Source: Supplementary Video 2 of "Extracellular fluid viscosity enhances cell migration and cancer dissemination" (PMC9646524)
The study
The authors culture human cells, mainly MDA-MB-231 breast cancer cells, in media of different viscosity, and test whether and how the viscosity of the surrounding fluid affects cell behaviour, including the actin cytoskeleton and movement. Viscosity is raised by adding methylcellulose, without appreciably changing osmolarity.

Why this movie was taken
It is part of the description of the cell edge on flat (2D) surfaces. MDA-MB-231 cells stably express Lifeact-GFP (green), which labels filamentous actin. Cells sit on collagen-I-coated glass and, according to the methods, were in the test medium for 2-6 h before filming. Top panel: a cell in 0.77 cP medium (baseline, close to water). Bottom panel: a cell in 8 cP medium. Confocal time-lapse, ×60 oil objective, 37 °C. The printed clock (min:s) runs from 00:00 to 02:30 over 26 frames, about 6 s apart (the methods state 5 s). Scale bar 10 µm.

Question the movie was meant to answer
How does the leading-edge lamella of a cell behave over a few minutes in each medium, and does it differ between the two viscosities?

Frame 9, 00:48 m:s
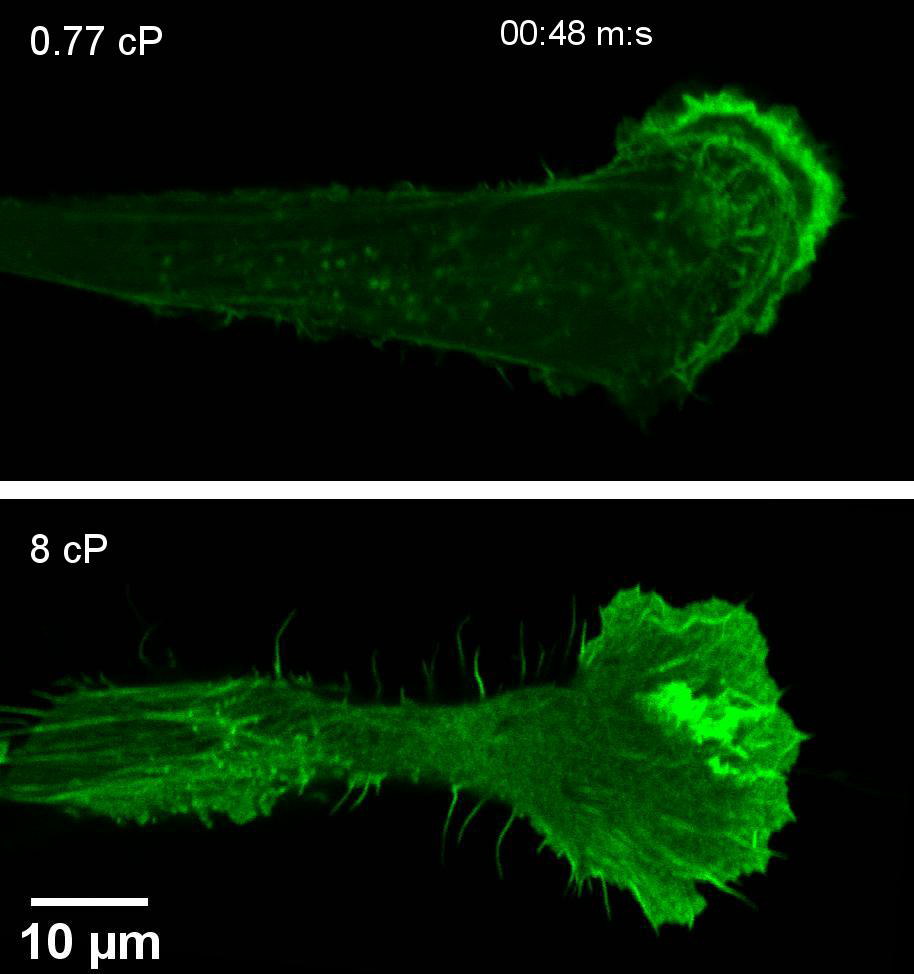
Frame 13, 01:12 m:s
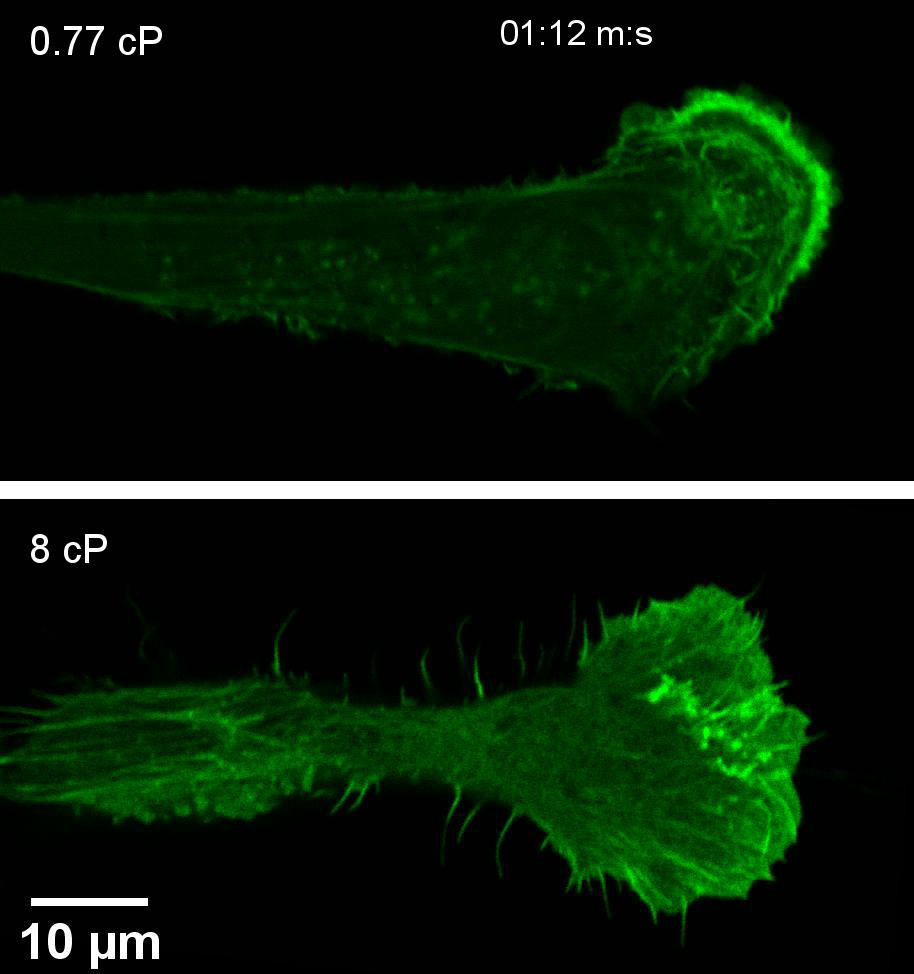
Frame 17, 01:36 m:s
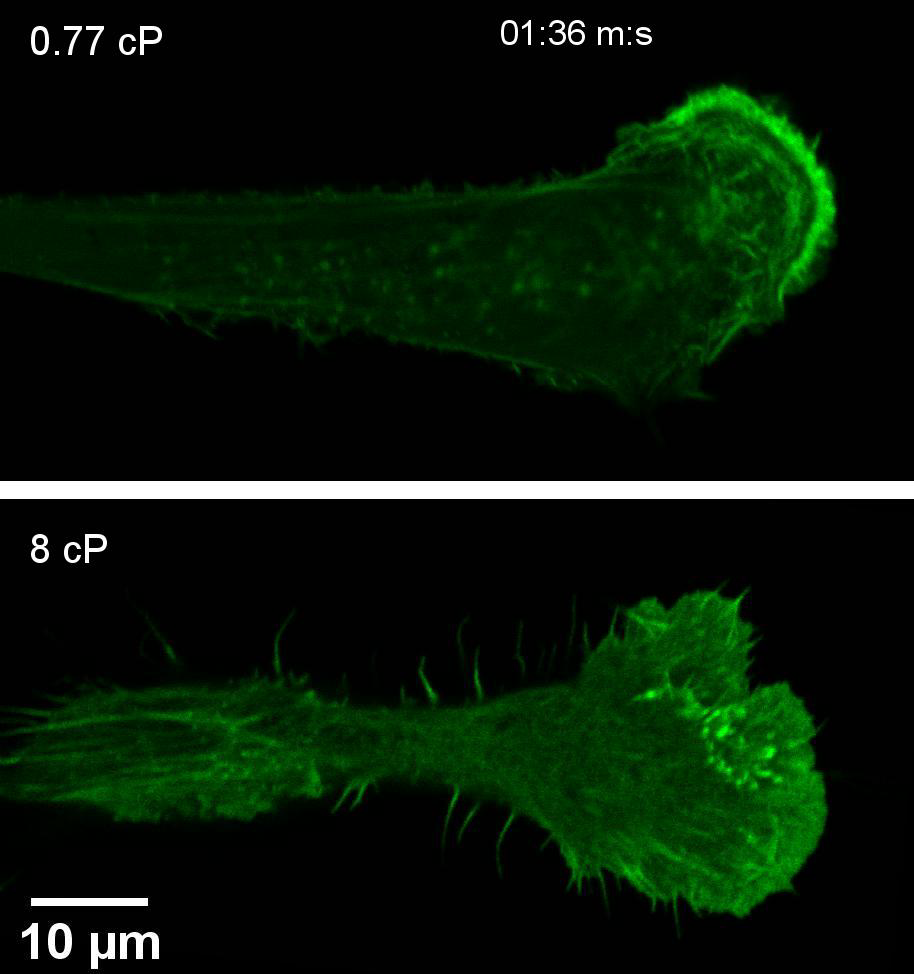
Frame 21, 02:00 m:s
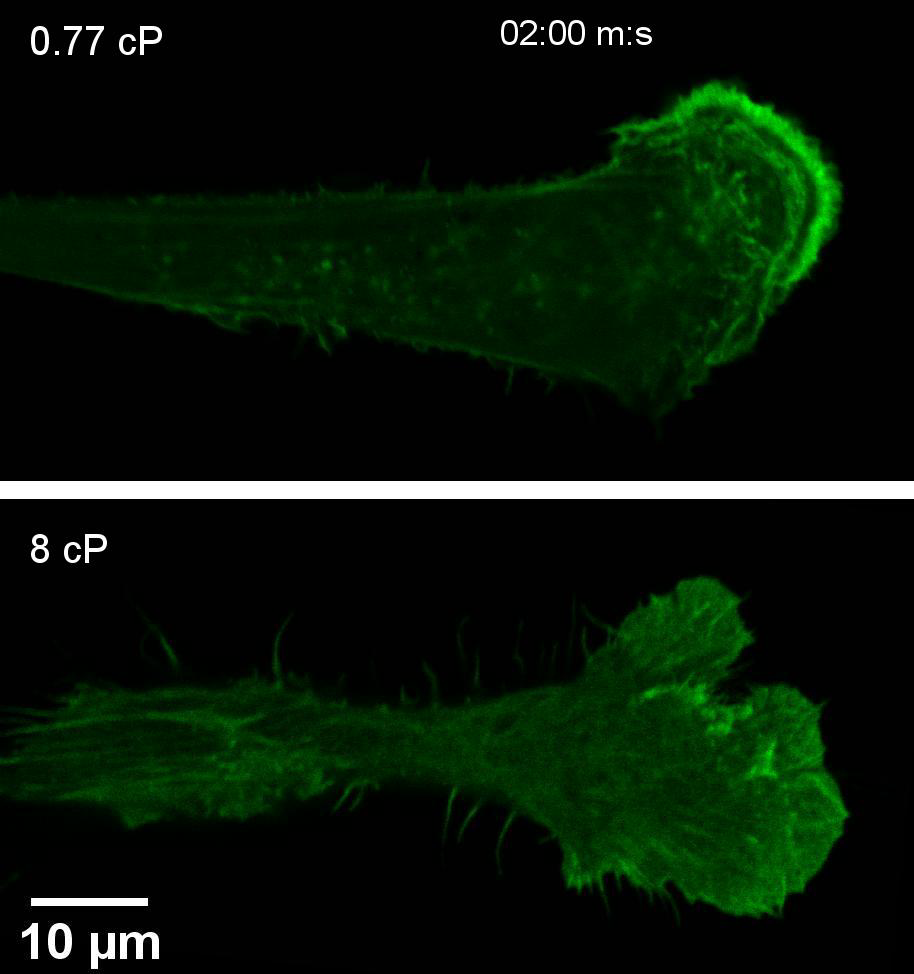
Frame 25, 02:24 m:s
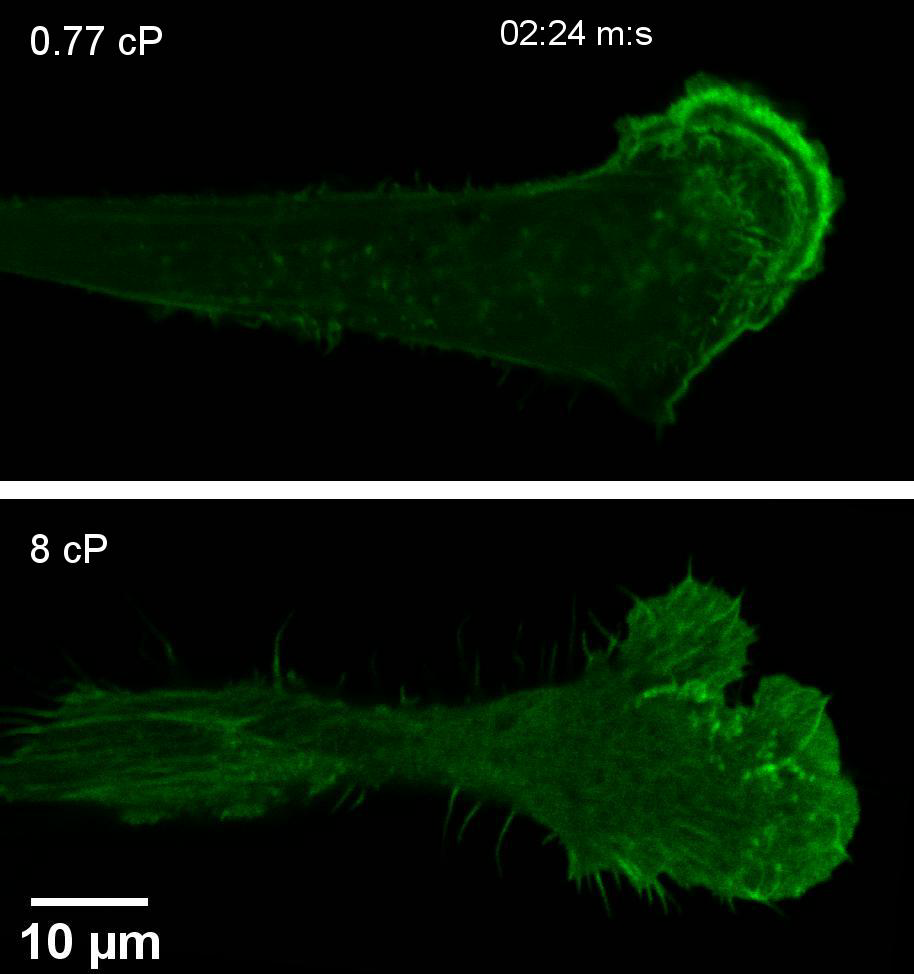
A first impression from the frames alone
The dense actin patch marks in advance where the fan will split. Seen: the patch lies along a diagonal between the upper lobe and the rest of the fan well before any deep cleft exists. As it breaks up, its rear part becomes a thin bright line with comb-like spikes at the base of the upper lobe. The cleft that opens from about 01:36 ends against this line, which stays conspicuous to 02:30 while other remnants become scattered puncta. The notes treat patch and cleft separately. Inference: the patch may be a contractile or folded seam that fixes where the lamella divides, and its rear part may become the new inner margin. Alternatively, a local loss of adhesion could cause both.

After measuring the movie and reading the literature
One cell-edge notch deepened beside an actin patch
In one cancer cell in thick fluid, one notch in the spreading front deepened towards the side of a dense actin patch seen earlier, but it did not open along the patch, a shallow notch was already there in the first frame, and six of seven edge withdrawals counted happened away from the patch, so the patch does not forecast where the front divides.

Two limits come first. The claim that a patch sets where a front divides needs many cells and adhesion, myosin or ablation data, which do not exist here; and the tests that could be run mostly came out against it. Everything below rests on one cleft in one cell.

The leading edge of a crawling cell is a thin actin sheet whose sectors advance and withdraw. In the 8 cP cell the sheet carries a very bright actin patch and later divides into an upper and a front lobe. The patch is real, persists through frames 7-10 and then breaks into puncta and a thin, spiked, nearly stationary line. The cleft is real too: the sector loses 15.5 µm² in frames 13-22, the deepest withdrawal in the movie, at about 0.1 µm/s. Its later tips lie within 0.5 µm of the frame 9-10 patch, a closeness that 11-15% of equally deep sites share.

The rest speaks against a forecast. The cleft enters 3.7-4.5 µm off the patch axis, at an angle, and skirts the patch. A 2.7 µm notch is already at that place in frame 1; it fills and reopens. A second notch, at the patch's lower arm, healed. Of seven edge losses counted in two separate windows, six lay 4.2 µm or more from the bright actin, two of them larger in area. I first read the kymograph as retraction stopping against the patch. Same-frame measurement does not uphold that: the tip stays 0.6-1.6 µm away, and actin inside this edge is no brighter than inside several edges that withdrew elsewhere. The bright line mostly stays inside the cell and is not its new margin.

The simplest account is ordinary retraction beside an advancing lobe, at a site already notched. Adhesions set such boundaries in other cells, but that is inference here. The patch may be a ventral rosette, known in this cell line, a folded-back ruffle or a contractile zone; Lifeact in one plane cannot say. Clipping hides its early structure and probable focus change exaggerates its break-up.

The paper shows patch (Extended Data Fig. 2h) and notch (Fig. 1h) without linking them. No other opened movie tests the link; the 8 cP cell in Video 3 is clefted without a visible patch, in another probe. What is left as new is a single coincidence.

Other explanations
1. Patch as seam or backstop fixing the split (about 8%). Tests it needs: contact at the halt (run: failed, tip stays 0.6-1.6 µm from the bright structure of the same frame); special actin at the halted edge (run: failed, 1.43x against 1.27-1.59x elsewhere); axis matches path (run: failed, 3.7-4.5 µm off); many cells, myosin, adhesion, ablation (cannot be run). For: tips 0-0.5 µm from the frame 9-10 core; myosin-IIA puncta in 8 cP lamellae of other cells. The patch's lower arm pointed at another notch (1.6 µm deep at frame 5) that healed by frame 17.
2. Patch and notch both remnants of one earlier failed or folded-back protrusion with poor adhesion (about 12%). For: both present at frame 1, ragged border. Against/untested: no z-stack; the start precedes the movie.
3. Patch is a podosome rosette or ventral actin wave, incidental to the cleft (identity of the patch only; compatible with the best explanation). For: ring of puncta, frames 16-18; rosettes occur in MDA-MB-231 (PMC4370635). Against: no markers, no even expansion.
4. Artefact (about 5%): clipping and focus change distort patch brightness and break-up timing, but the cleft outline is real.

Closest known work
- PMC2535565 (opened), nearest: nascent adhesions arrest actin flow and define the lamellipodium/lamellum boundary; lamellipodia advance and retract. Same: cyclic edge behaviour. Differs: adhesion imaged, spreading cells, no clefts.
- PMC4370635 (opened): ventral F-actin/cortactin rosettes in 14% of parental MDA-MB-231, lasting minutes, often merging with the edge. Same: cell line, time scale, ring look. Differs: linked to protrusion, not splitting.
- PMC9646524 (source, opened): same cell, no patch-cleft relation.
- PMC3206032 (opened): adhesive ventral F-actin waves in U2OS; no lamella division.
- PMC4167701, PMC12752515, PMC3914813: abstract openings only.
Left as new: only that one cleft in one cell deepened near an earlier actin patch. None of the eight search listings showed a paper on a patch predicting a cleft.

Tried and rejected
- Patch axis predicts path: off by 3.7-4.5 µm at entry.
- Patch necessary for retraction: 6 of 7 counted losses are away from it.
- Patch sufficient: the notch at its lower arm healed.
- Patch pixels preferentially lost: 1-2% against 6-8%.
- Retraction halts on contact (my own earlier backstop reading, from the kymograph): not upheld in same-frame distances.
- Halted edge unusually bright: no.
- Closeness independent of threshold: holds at 1.6-2.0x, weakens at 2.2x.
- My earlier figure of 3.5 µm² lost was the net of frames 15-26; the loss in frames 13-22 is 15.5 µm².
- Drift: negligible. Convex-hull notch picker switched notches in frames 3-7, so a chord depth was used. Fixed-line edge in frames 25-26 invalid. Fig. 1h first mis-cropped.

